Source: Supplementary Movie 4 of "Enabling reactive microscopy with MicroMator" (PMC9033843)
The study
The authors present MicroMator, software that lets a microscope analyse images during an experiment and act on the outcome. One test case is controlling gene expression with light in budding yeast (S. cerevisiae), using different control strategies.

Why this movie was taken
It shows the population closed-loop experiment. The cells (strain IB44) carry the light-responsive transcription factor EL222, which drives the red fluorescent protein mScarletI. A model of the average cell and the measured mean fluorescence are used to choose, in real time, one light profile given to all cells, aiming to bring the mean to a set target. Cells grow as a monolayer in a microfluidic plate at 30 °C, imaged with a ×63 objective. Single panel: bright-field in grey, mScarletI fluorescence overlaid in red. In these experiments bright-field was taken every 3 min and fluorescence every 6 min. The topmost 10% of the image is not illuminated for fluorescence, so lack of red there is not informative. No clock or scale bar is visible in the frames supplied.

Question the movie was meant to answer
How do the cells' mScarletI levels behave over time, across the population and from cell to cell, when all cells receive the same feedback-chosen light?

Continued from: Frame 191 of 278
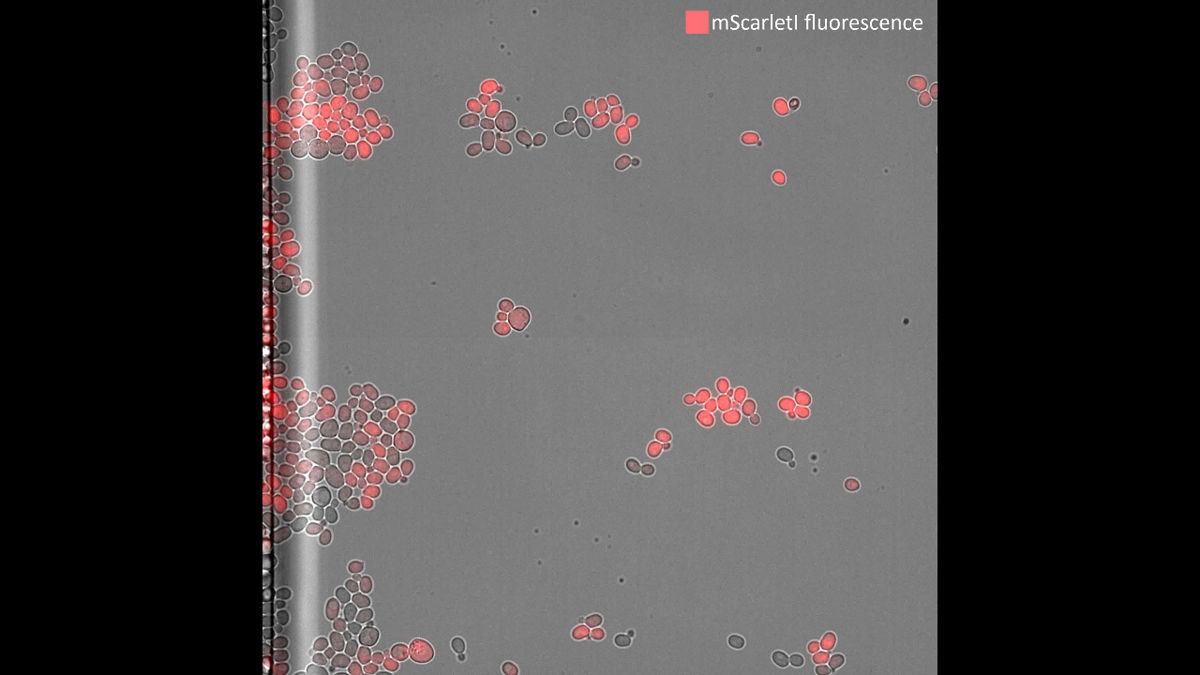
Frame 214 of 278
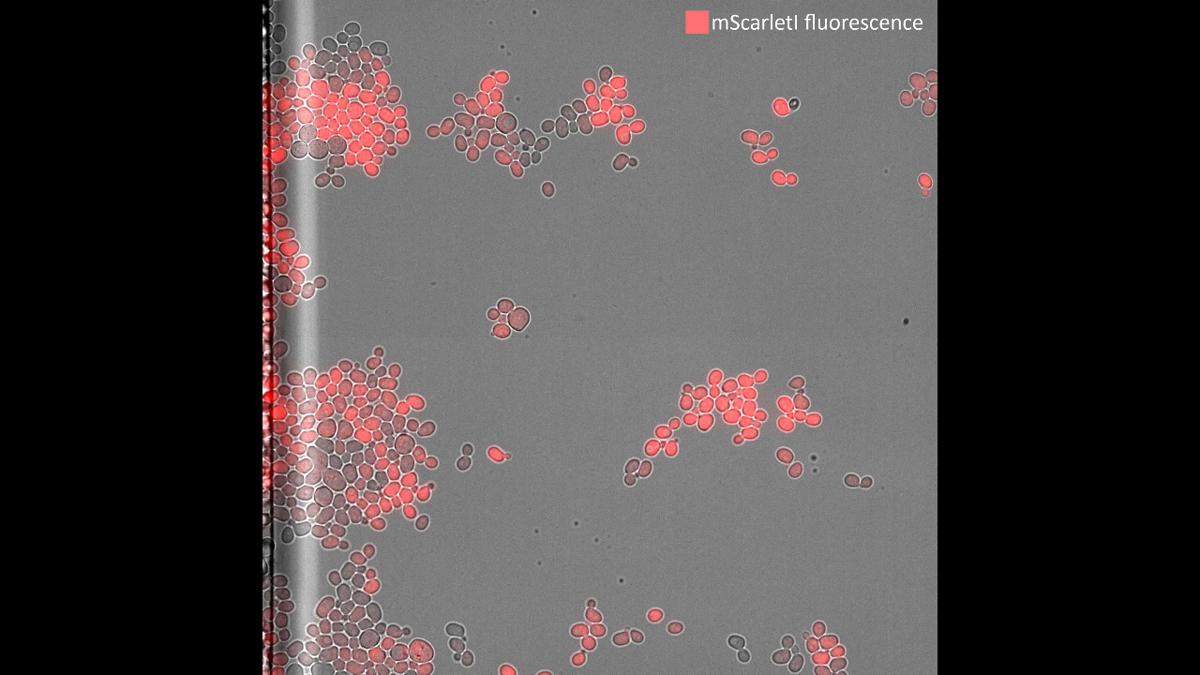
The yeast still make mScarletI faster than growth dilutes it, though the climb levels off at the end. Over roughly 69 min cell area grows by about two-thirds while total fluorescence more than doubles, so the mean rises by roughly 40%. The upper cluster brightens as it expands, and the former dark trio's family also brightens as it grows by about 70%; their brightest cells are near the display limit, so the true rise may be larger. Because division would halve a stable protein, this needs continued synthesis, probably from sustained or repeated EL222 activation. Several dark cells at the top of the upper cluster lie in or near the unlit strip, so they are uninformative.

Recruitment continues: nearly undetectable cells drop from about one in seven to one in twenty-five, and brightness becomes more even relative to the mean. In the edge cluster, dark inner cells gain faint signal as it enlarges. The weak pair beside the bright family buds and gains faint signal, and a single dark cell nearby brightens while budding, so these were late or weak responders.

Other levels fall: one faint single cell pales as it buds, consistent with dilution, and the isolated mother also fades slightly. Some small families stay dark through budding. Common light raises expression across most cells without equalising it.

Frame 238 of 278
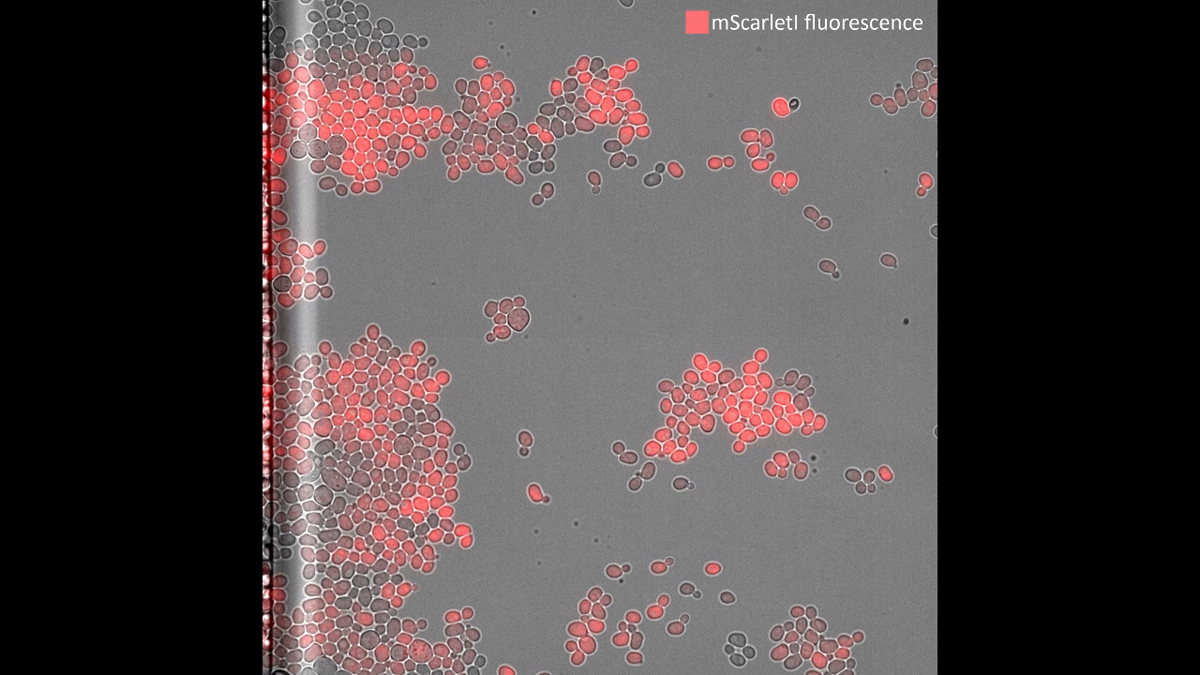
The yeast have settled into near-balance: synthesis replaces most of the mScarletI that division dilutes, but the balance point differs between families. Over roughly 72 min the edge cluster grows enough to merge with the family below it, and the former dark trio's family absorbs its fluorescent neighbours. Both keep a broad signal, although some of the trio family's outer cells are paler. The mixed family opposite, near the field's lower border, also pales overall as it multiplies, so dilution probably wins there.

Within the edge cluster, a strongly fluorescent outer patch surrounds a few persistently dark cells. Uneven light could hardly act at single-cell scale, so differences in EL222 or promoter output are likelier, with relatives staying together in the monolayer. A dark pair elsewhere divides and stays dark.

One bright single cell loses its daughter and soon rebuds, direct support for cells washing away. The upper cluster's growing dark cap lies in the unlit strip and says nothing about expression.

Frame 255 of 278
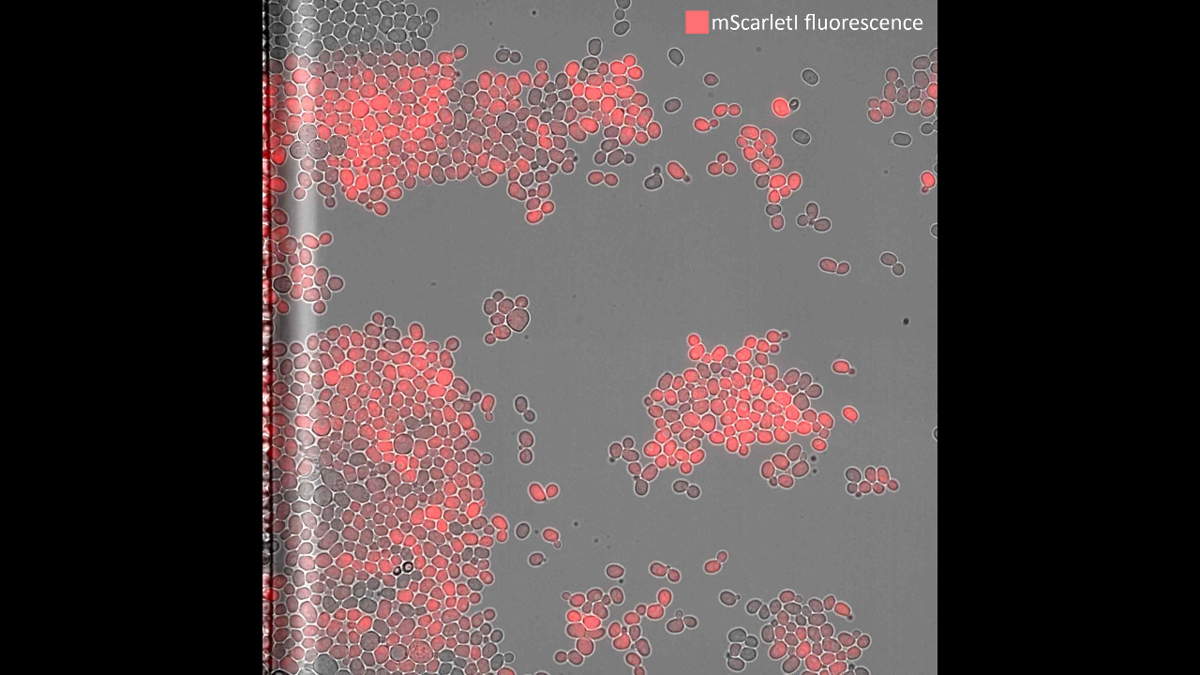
The yeast hold near-balance: over roughly 51 min, less than a typical doubling, most families add cells without a clear change in overall mScarletI. EL222-driven synthesis therefore probably still replaces what growth dilutes. The upper cluster merges with its paler and brighter neighbours, and the former dark trio's family fills in its gaps, keeping an intense side while its opposite flank stays paler.

Individual cells show the balance tipping. A bright single cell near the field's lower border pales as it buds, and the fluorescent cell beside a small dark group pales as it divides, while its neighbours gain only faint signal. A bright cell with a shrunken, probably dead partner does not bud and stays intense.

In the edge cluster, the strong outer patch breaks into scattered bright cells among paler ones, probably through dilution, unequal synthesis and growth-driven rearrangement. A lower dark patch persists, as does the dark foursome near the lower border. Several dark singles also appear in the lit area, probably carried in, so common light still leaves the spread uncorrected.

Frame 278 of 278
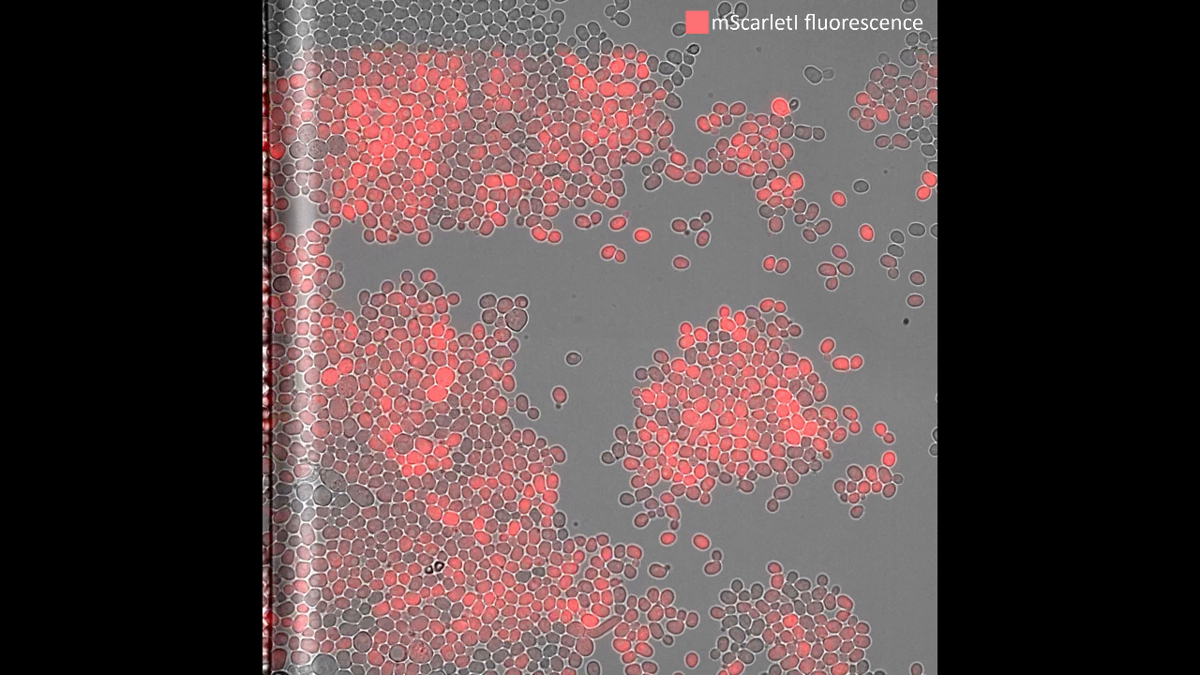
The yeast finish near balance: over roughly 69 min the families keep dividing and most cells stay fluorescent, so EL222-driven synthesis still replaces much of the mScarletI that growth dilutes. Growth pushes separate families into one another. The edge cluster absorbs most of the mixed family beside it, and the former dark trio's family expands into a compact disc that keeps its intense flank.

Differences travel with lineage. The dark foursome multiplies into a larger, mostly dark group within its paler neighbour family, supporting an inherited weak response over dark cells merely drifting in. In the edge cluster, the bright cells around one dim large cell remain a compact patch while paler cells multiply nearby. Two large, intense neighbours and the bright cell with the shrunken partner show no clear budding, so slow dilution probably helps keep them bright.

Common light has sustained expression without equalising it. Whether the mean reached its target cannot be read from this overlay.

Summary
Blue light activates EL222, which drives mScarletI transcription. Mature fluorescence appears after a delay, and the level falls mainly as growth dilutes this probably stable protein. Frames 56–90 are mostly a held image, so times below run from frame 91 and assume 3 min per frame; cell area then doubles about every 100 min, a plausible yeast growth rate. At the start, budding yeast were mostly dark (frames 48–91). Many switched on about 45 min later and brightened until about 2 h (frame 133). At 2–3.5 h (frames 133–162), synthesis and dilution roughly balanced and the mean sagged slightly, while some dark families switched on late. From about 4 to 6 h (frames 168–213), expression outpaced growth and the mean nearly tripled. From about 6 to 9.4 h (frames 214–278), dividing families mostly stayed fluorescent and the mean held within about 5%, which requires continued synthesis, but some cells paled and a few remained dark. Growth merged scattered families into large monolayers, and some cells arrived or left with flow. The light input itself is never visible, so links to particular light pulses are inferred.

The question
The movie answers this largely. Over time, mean mScarletI rises in two steps, the second much larger, then holds a plateau for over 3 h through many divisions (frames 106–133, 168–213, 214–278). Across cells, shared light leaves a wide but narrowing spread: fluorescent and dark relatives touch in frame 133, and bright, pale and dark cells still intermingle in frame 278. Relative to the mean, the cell-to-cell variation falls from about 100% (frame 162) to 64% (frame 214) and 56% (frame 278), and nearly undetectable cells fall from almost 40% to about 3%. Late recruitment explains part of this; clipping of the brightest cells may add to it. Feedback on the mean therefore does not equalise individuals. By the same measure the open-loop movie keeps a similar late spread (about 54%), whereas single-cell control is tighter for much of its plateau (about 35–45%), as expected if only individual light can correct individual cells; different starting cells and display limits make this a rough comparison. The steady plateau is what successful control of the mean would look like, but no target, light record or measured trace is shown, so the match to target cannot be judged. Darkness in the top strip is uninformative.

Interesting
1. Expression level often follows lineage. The upper isolated family splits into bright and dim branches (frame 133), and a dark foursome later forms a mostly dark group (frame 278). Inherited EL222 amount or promoter state could explain this. Moderately sure of the pattern, unsure of the cause. Test: track lineages with tagged EL222, or sort dim cells, regrow them and re-induce.

2. Several very large founder cells are dim beside smaller bright relatives, though a few are intense. The largest 3% of cells are about a third dimmer than the rest in frame 214, but no different by frame 278. Replicative age, cell size or poor health might slow or lower inducible expression. Low confidence. Test: stain bud scars and compare induction at matched size, with a constitutive reporter as control.

3. A dark pair drifted in about 20 min before most cells first lit up, yet its family became clearly fluorescent only about 1.5 h after them (frames 99–162). Its founders may have missed the first light and answered a later one, giving a natural switch-on delay while biasing the mean; slow induction is the alternative. Low to moderate confidence. Test: match entry times to the light record, then exclude newcomers from the feedback.

